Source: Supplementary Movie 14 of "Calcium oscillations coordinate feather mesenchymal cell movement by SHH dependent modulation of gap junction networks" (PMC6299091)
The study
The authors culture embryonic chicken dorsal skin and use calcium imaging, drugs and cell tracking to study ion channels, calcium and cell movement in growing feather buds.

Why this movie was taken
It tests how bud cells respond to KCl, applied by bath perfusion to depolarize cell membranes (100 mM KCl solution in the methods). A Hamburger & Hamilton stage 35 skin was cut into a one-bud-wide strip and laid on its side, so the bud is seen in profile. Cells carry a virus expressing the calcium sensor GCaMP6s (green, brighter when calcium rises) and mCherry (red, the reference for uneven infection). Left panel: the two colours merged. Right panel: GCaMP6s/mCherry ratio in pseudocolour, blue low (0.25) to red high (0.45). Confocal time-lapse; the printed clock runs from 00:00:00 to 00:08:01, read as about 8 min. Scale bar 50 µm. The time of KCl application is not given for this movie, and bath exchange can take up to 2 min. The bud's anterior and posterior sides are not labelled.

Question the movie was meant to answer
Does calcium in the bud change during the KCl experiment, and if so where, when and in what way?

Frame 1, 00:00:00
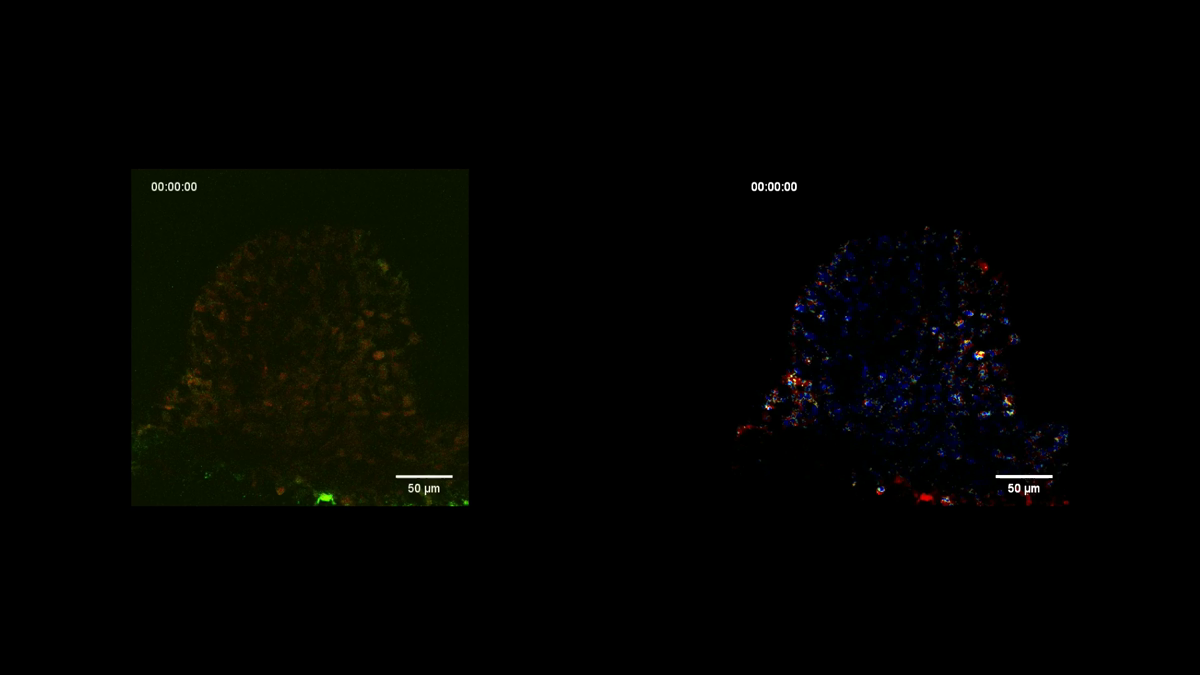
This is a feather bud seen in profile: a dome of mesenchyme about 100 µm across and 85 µm tall, normally sheathed by epithelium and rising from the dermis of embryonic skin. At this stage, buds generally elongate as mesenchymal cells rearrange and proliferate, guided by epithelial–mesenchymal signalling. Cytosolic calcium is one way such cells could coordinate movement. Resting cells keep it near 100 nM by pumping it out and into the ER, against a steep inward gradient. Raising external potassium collapses the potassium gradient and depolarizes the membrane. If bud cells carry voltage-gated calcium channels, calcium should enter and GCaMP6s should brighten; without such channels, depolarization alone would weaken the drive for entry. The test is therefore which cells can turn voltage into calcium, and whether they respond singly or together.

For now the bud looks quiet. mCherry marks infected cells through much of the dome while GCaMP6s stays dim, and most measurable cells have a low ratio. Scattered cells along both flanks and at one basal corner read higher, perhaps from spontaneous activity, though speckled ratios in such dim cells are partly noise. The intensely GCaMP6s-bright patch beneath the bud may be injured, calcium-loaded tissue or autofluorescence. One frame cannot distinguish steady from transient elevation, nor show whether KCl has arrived.

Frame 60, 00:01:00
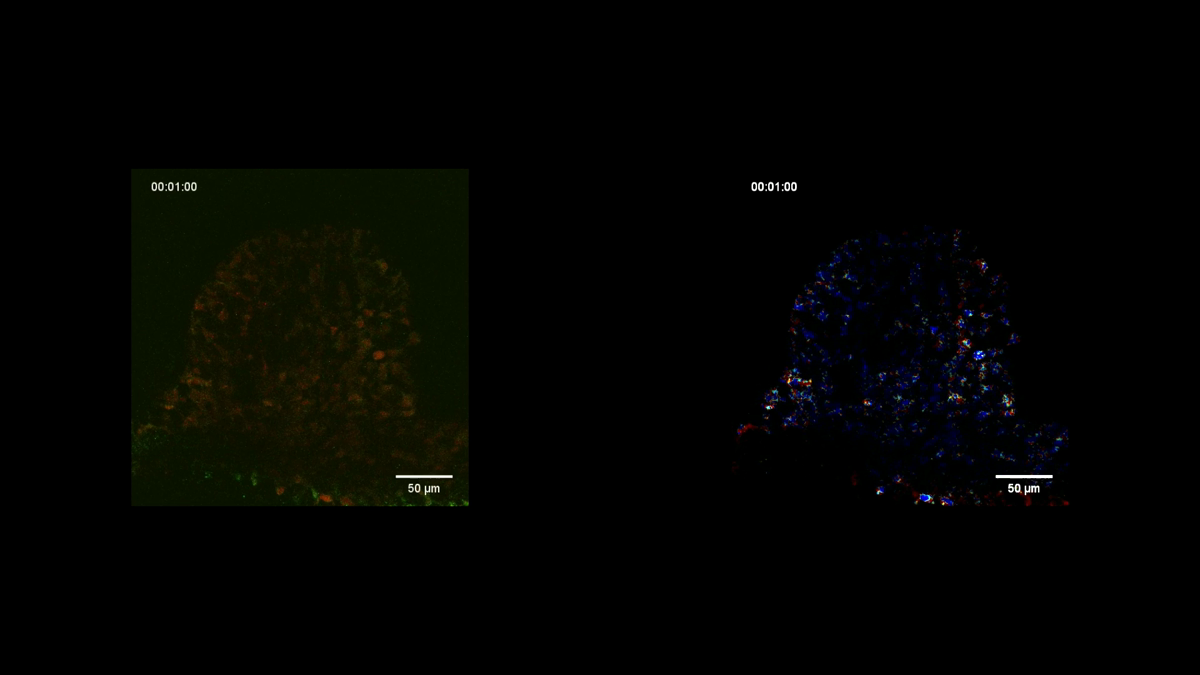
The bud's mesenchyme stays unresponsive through the first minute: no calcium rise spreads through the dome. Its pooled GCaMP6s/mCherry ratio instead drifts down by nearly a fifth on both flanks and in the core, as GCaMP6s dims while mCherry holds steady. Such a uniform drift probably reflects sensor bleaching or tissue settling under the laser, so it explains much of the fading at the flanks and basal corner. One cell on the inner side of a flank does fire: its ratio roughly triples from about 00:00:42, peaks near 00:00:51 and is almost back by 00:01:00. Calcium can therefore rise and be cleared within about 20 seconds in a single bud cell.

The deep tissue beneath the bud is much more active. Individual cells there brighten in GCaMP6s and dim over roughly ten to thirty seconds. The first bright cell drops to a low ratio while its mCherry remains, so my suggestion of injury or autofluorescence now looks wrong: it was a reversible calcium transient. Such pulses probably reflect brief entry or store release followed by pumping. Their onsets differ, yet several overlap around 00:00:30, so they may be independent or only loosely coupled.

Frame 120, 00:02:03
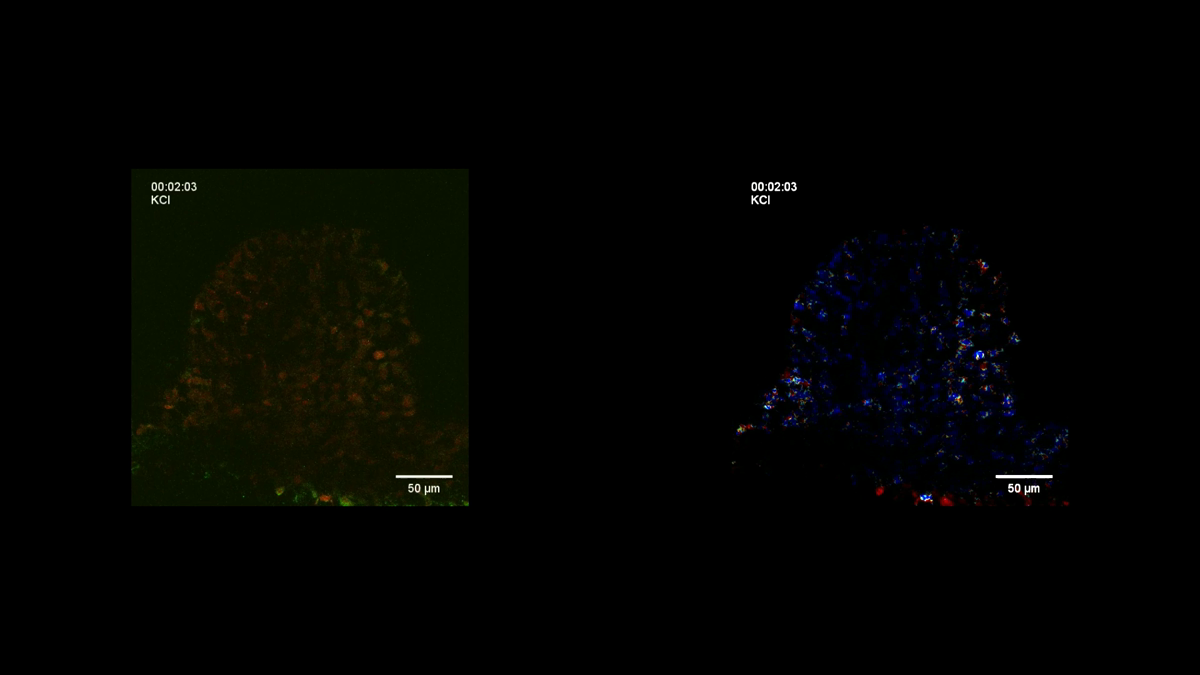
The bud's mesenchyme stays at rest right up to the KCl switch. The printed label is absent at 00:01:50 and present by 00:02:03, so the first two minutes now serve as an untreated baseline, and the activity described so far arose without added KCl. Most dome cells keep a low ratio, and the flank and basal-corner cells only flicker. A faint GCaMP6s glint at one flank is too small to call a response, and bath exchange may delay depolarization by up to two minutes.

The deep cells keep pulsing on their own. One with a low ratio at 00:01:00 is strongly raised by 00:01:09, stays high for about 20 to 30 seconds, and is low again by 00:01:50. It appears to be the cell that had just recovered, which would make this a repeat, as expected if stores or channels recover between pulses. Two neighbours rise later and remain raised, so their timing is still staggered. Any KCl effect must stand out from this spontaneous firing.

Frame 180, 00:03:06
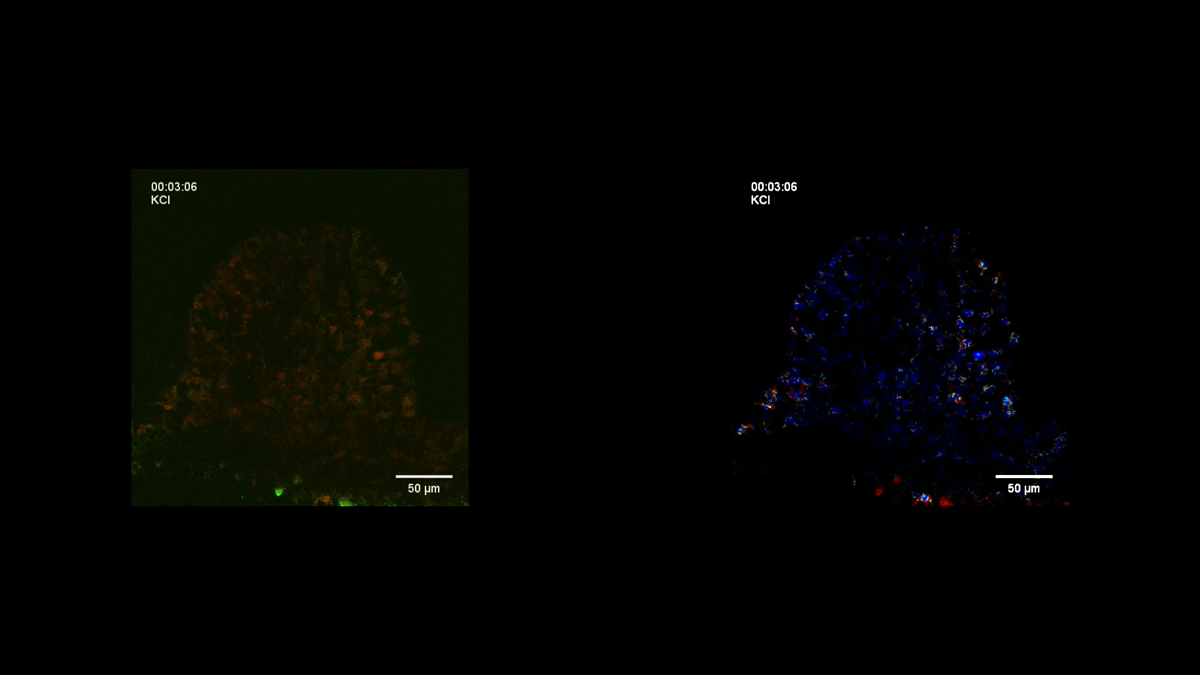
About a minute after the KCl label appears, the bud's mesenchyme has still not responded as a population: most dome cells keep a low ratio and no wave or synchronous rise crosses them. Potassium may not yet have reached the tissue, or these cells may convert depolarization into calcium entry poorly.

The clearest exception is one cell in the lower core of the dome, which is rising by about 00:02:10, roughly doubles its ratio by 00:02:19 and is almost back at baseline by 00:02:35. Its immediate neighbours stay low or barely change, so this brief pulse was not clearly passed on. A few cells on one flank also brighten weakly and fade. Sustained depolarization would more likely hold calcium up or recruit many cells, so these look spontaneous, though an early KCl effect is possible.

The deep cell seen repeating rises again by about 00:02:16 and recovers by 00:02:44. Its pulses now come roughly once a minute, perhaps reflecting store refilling, and span the switch without obvious change. Its neighbours still fire out of step.

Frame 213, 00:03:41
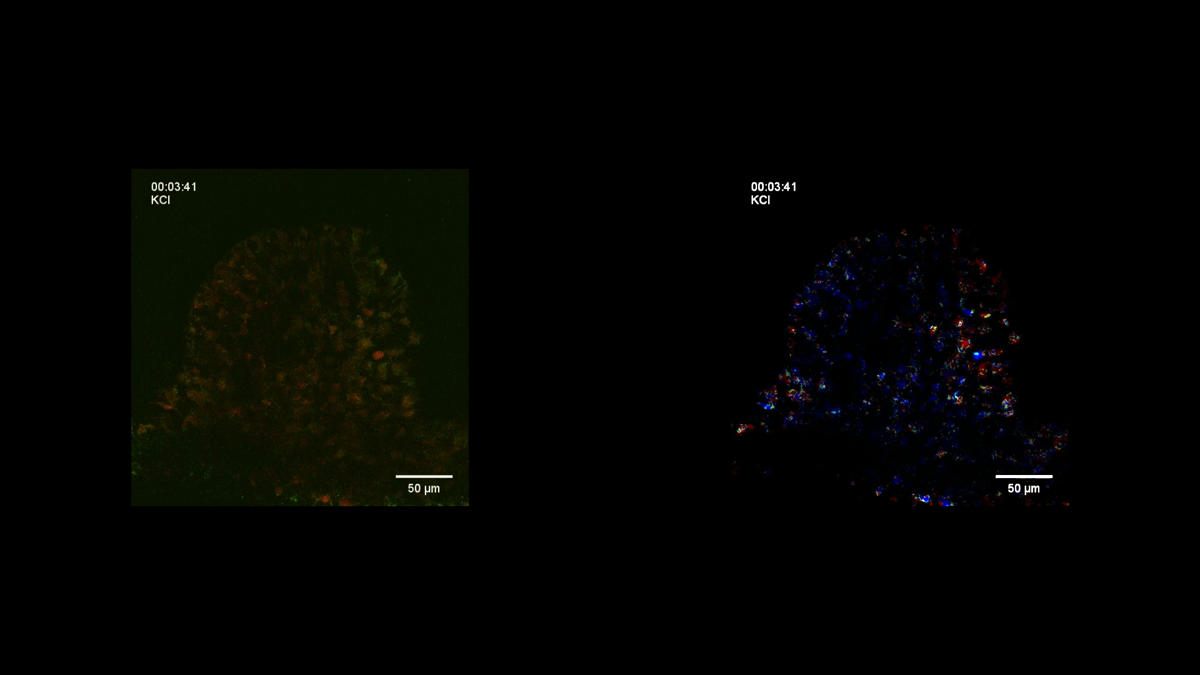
The bud mesenchyme now shows its first collective calcium rise, and it starts across the whole dome, most strongly along one flank. By about 00:03:28 the pooled GCaMP6s/mCherry ratio is climbing in that flank, the core and, more weakly, the opposite flank. By 00:03:41 they stand near 1.6, 1.5 and 1.3 times their levels just before. Only the strong flank has many cells crossing into high displayed ratios, partly because its cells started closest to the scale's floor. The delay, roughly 90 seconds after the KCl label, fits bath exchange, so depolarization is probably opening voltage-gated calcium channels, with release from stores possibly adding to entry.

The near-common onset argues against potassium reaching one side much earlier, and no wavefront is visible. Stronger cells may carry more channels or be better coupled by gap junctions. One strongly mCherry-positive cell among the responders stays flat. Its resting GCaMP6s is no dimmer than its neighbours', so it does not simply lack sensor.

The deep cells pause: two raised ones fall low by about 00:03:35, and the repeating one has been silent since 00:02:44. Depolarization could be reducing the drive for entry there, but this may be an ordinary gap between pulses.

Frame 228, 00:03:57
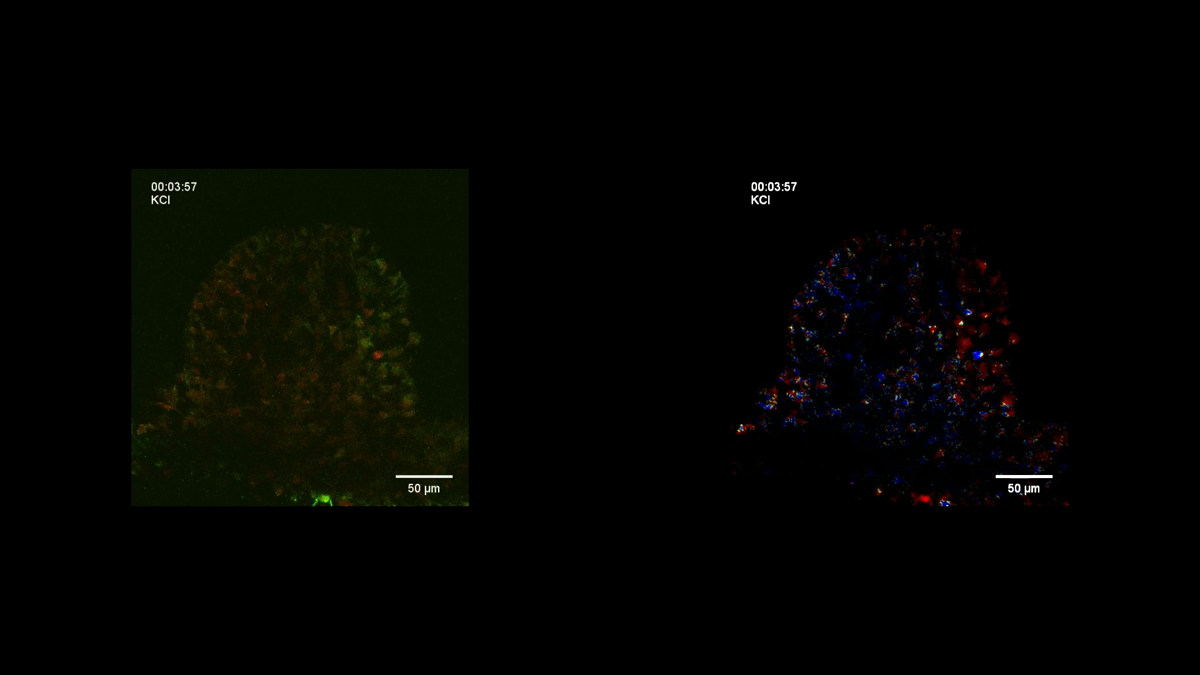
The whole bud is now building a shared calcium elevation, steepest in the responding flank. By 00:03:57 the pooled ratio has reached about 2.5 times its pre-response level in that flank, 2.3 times in the core and 1.8 times in the opposite flank. Flank cells from near the tip to the base fill in at high displayed ratio by about 00:03:51, and GCaMP6s keeps brightening after the display saturates. Nearly 30 seconds of rise without recovery is what maintained depolarization should produce: entry, probably through voltage-gated channels, outrunning pumping. The skin beside this flank's base rises as well.

The core and opposite flank still look speckled because many of their cells sit low on the display scale, but they climb in parallel with the flank, so this is a weaker response and not noise or late arrival. The proportionate rise is largest at the tip and upper core and smaller in the lower core, which hints at a gradient toward the tip as well as toward one flank. The strongly mCherry-positive cell stays low.

The repeating deep cell fires again, rising from about 00:03:44 and still high at 00:03:57, so suppression of deep activity by depolarization now looks unlikely.

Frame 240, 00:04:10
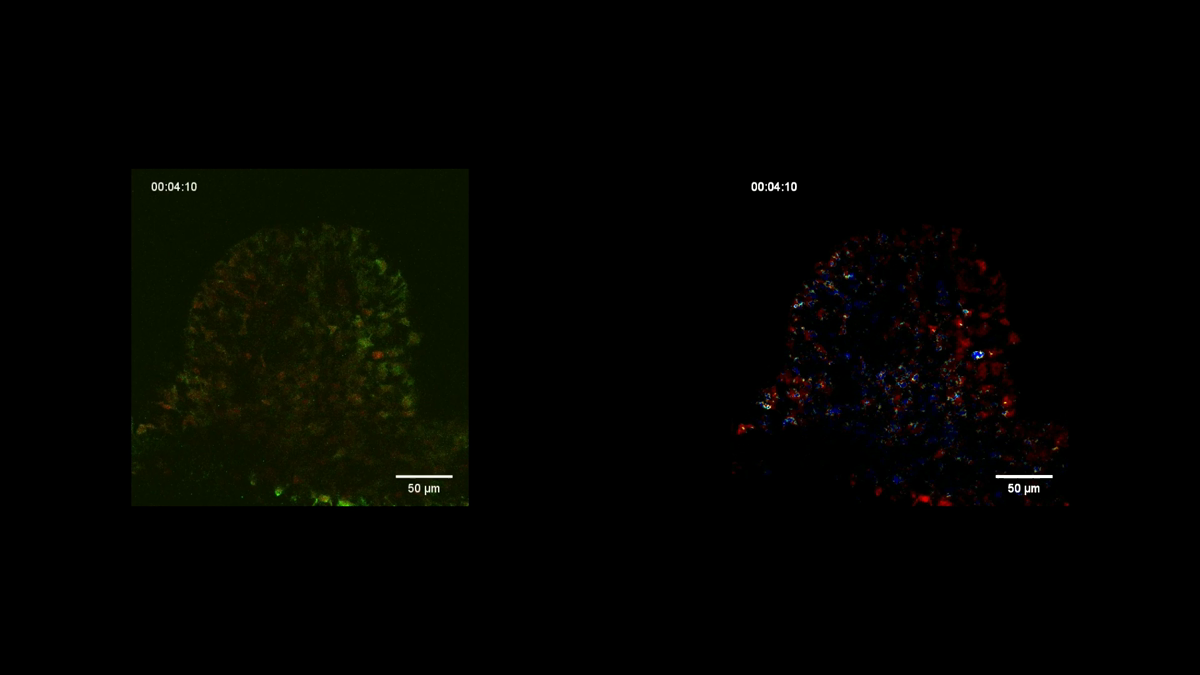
The bud's calcium keeps climbing everywhere as KCl delivery appears to end. The KCl label disappears between 00:04:00 and 00:04:03, yet by 00:04:10 the pooled ratio stands near 3.4 times its pre-response level in the responding flank, 3.2 times in the core and 2.3 times in the opposite flank. Given the roughly 90-second delay at onset, potassium probably remains raised around the cells, so this continued rise does not yet show that calcium outlasts depolarization.

Cells at the tip, in the upper core and along the opposite flank gain intermediate and high displayed ratios as low ones thin out. They have been rising alongside the flank, so the broadening seems to come from weaker cells crossing the display range, and not from calcium spreading outward. A shared trigger such as depolarization fits better than slow cell-to-cell spread, although gap junctions could still equalize voltage quickly among cells. The lower core stays mixed. The strongly mCherry-positive cell still does not respond; the rise at its edges probably belongs to its neighbours.

Below the bud, several deep cells are raised together, including one that brightens by about 00:04:03. The same cells also overlapped before KCl, around 00:00:30, so this is within their spontaneous behaviour.

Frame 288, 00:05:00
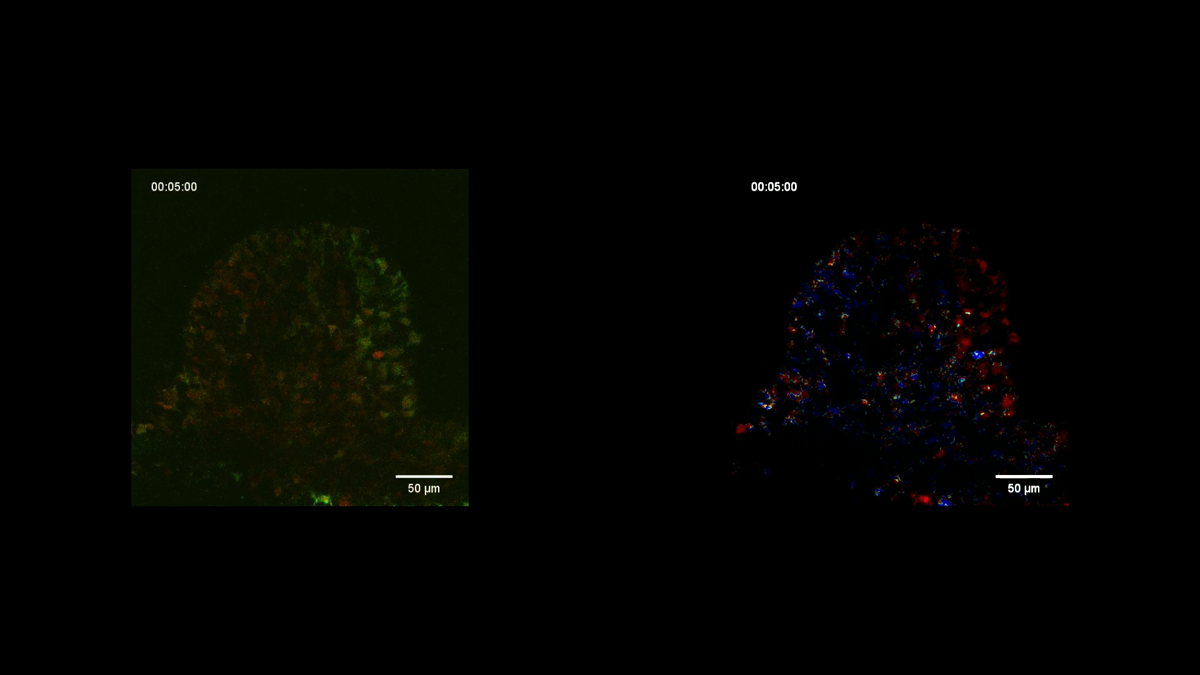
The bud's calcium rise peaks and turns over almost together in all regions. The pooled ratio tops out between about 00:04:24 and 00:04:33, near 4.3 times its pre-response level in the responding flank, 4.0 times in the core and 2.7 times in the opposite flank, with the largest fold rise at the tip. The fall begins about 30 seconds after the KCl label vanished, sooner than the 90 seconds needed for onset. That asymmetry would fit channels that open only once potassium has built up, and close as soon as washout brings voltage back below their threshold, leaving pumps to clear calcium.

What differs between regions is how much remains. By 00:05:00 the responding flank keeps about 60% of its rise, the core about half and the opposite flank about 40%. Low displayed ratios have returned outside the flank since about 00:04:41, while its outer and upper cells still read high because they fall from far above the scale. A larger calcium load, slower clearance or lingering potassium could explain the flank's greater retention.

The deep cells lose their shared elevation between about 00:04:26 and 00:04:46, then one is high again by 00:05:00 beside a low neighbour, continuing their own rhythm.

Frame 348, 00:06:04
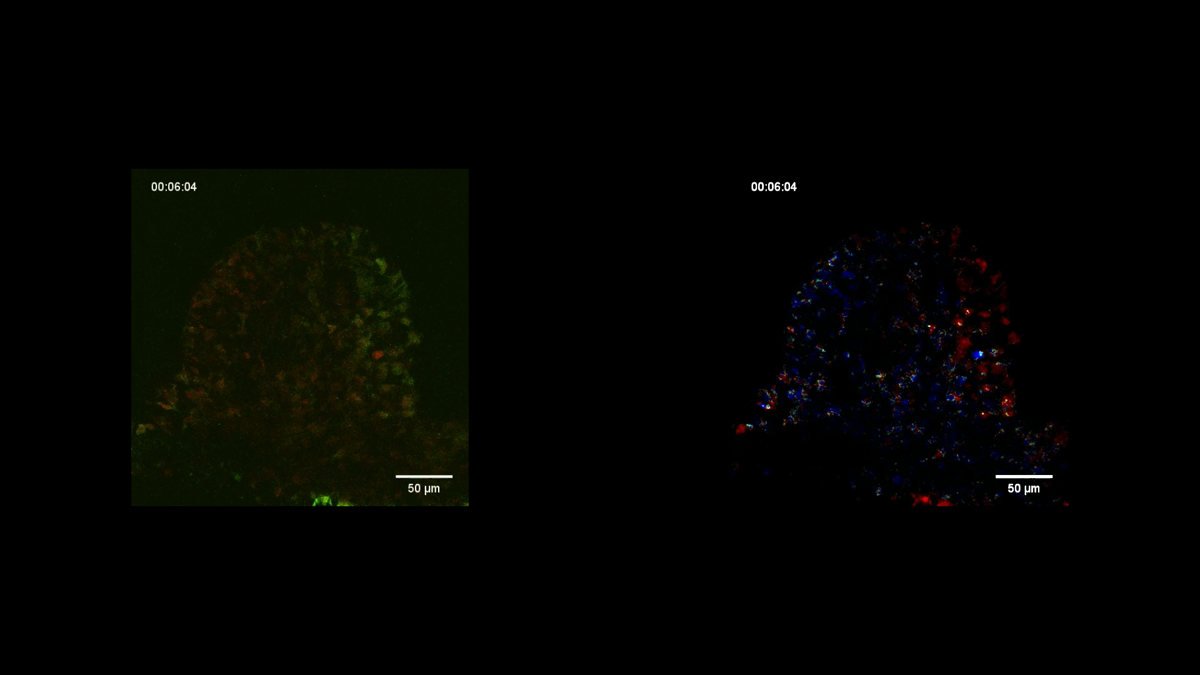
The bud's recovery stalls in its most responsive region. The responding flank falls to about half of its peak rise by 00:05:14, then holds that level through 00:06:04. The core settles near a third, and the opposite flank drops to about 15%, close to rest. Within the flank the remainder is graded, from about 60% of the rise in its upper part to under 40% at its base, and the skin beside it keeps less than a third. One upper cell stays conspicuously bright and brightens slightly again after about 00:05:45.

A fast fall followed by a plateau suggests that one source of calcium shut off quickly, probably voltage-gated entry, while another still balances the pumps. This is about two minutes after the KCl label vanished, so slow washout alone is becoming a weaker explanation. Continued entry, for instance through store-operated channels, or release from stores could hold the plateau, but potassium trapped locally remains possible.

Single-cell pulses reappear against the falling background: one cell at the basal corner of the opposite flank doubles its ratio near 00:05:50 and recovers within about 15 seconds. The deep cells still alternate: one is low by 00:05:32 as its neighbour rises, then climbs again by 00:06:04. Their pulsing evidently survives the KCl episode.

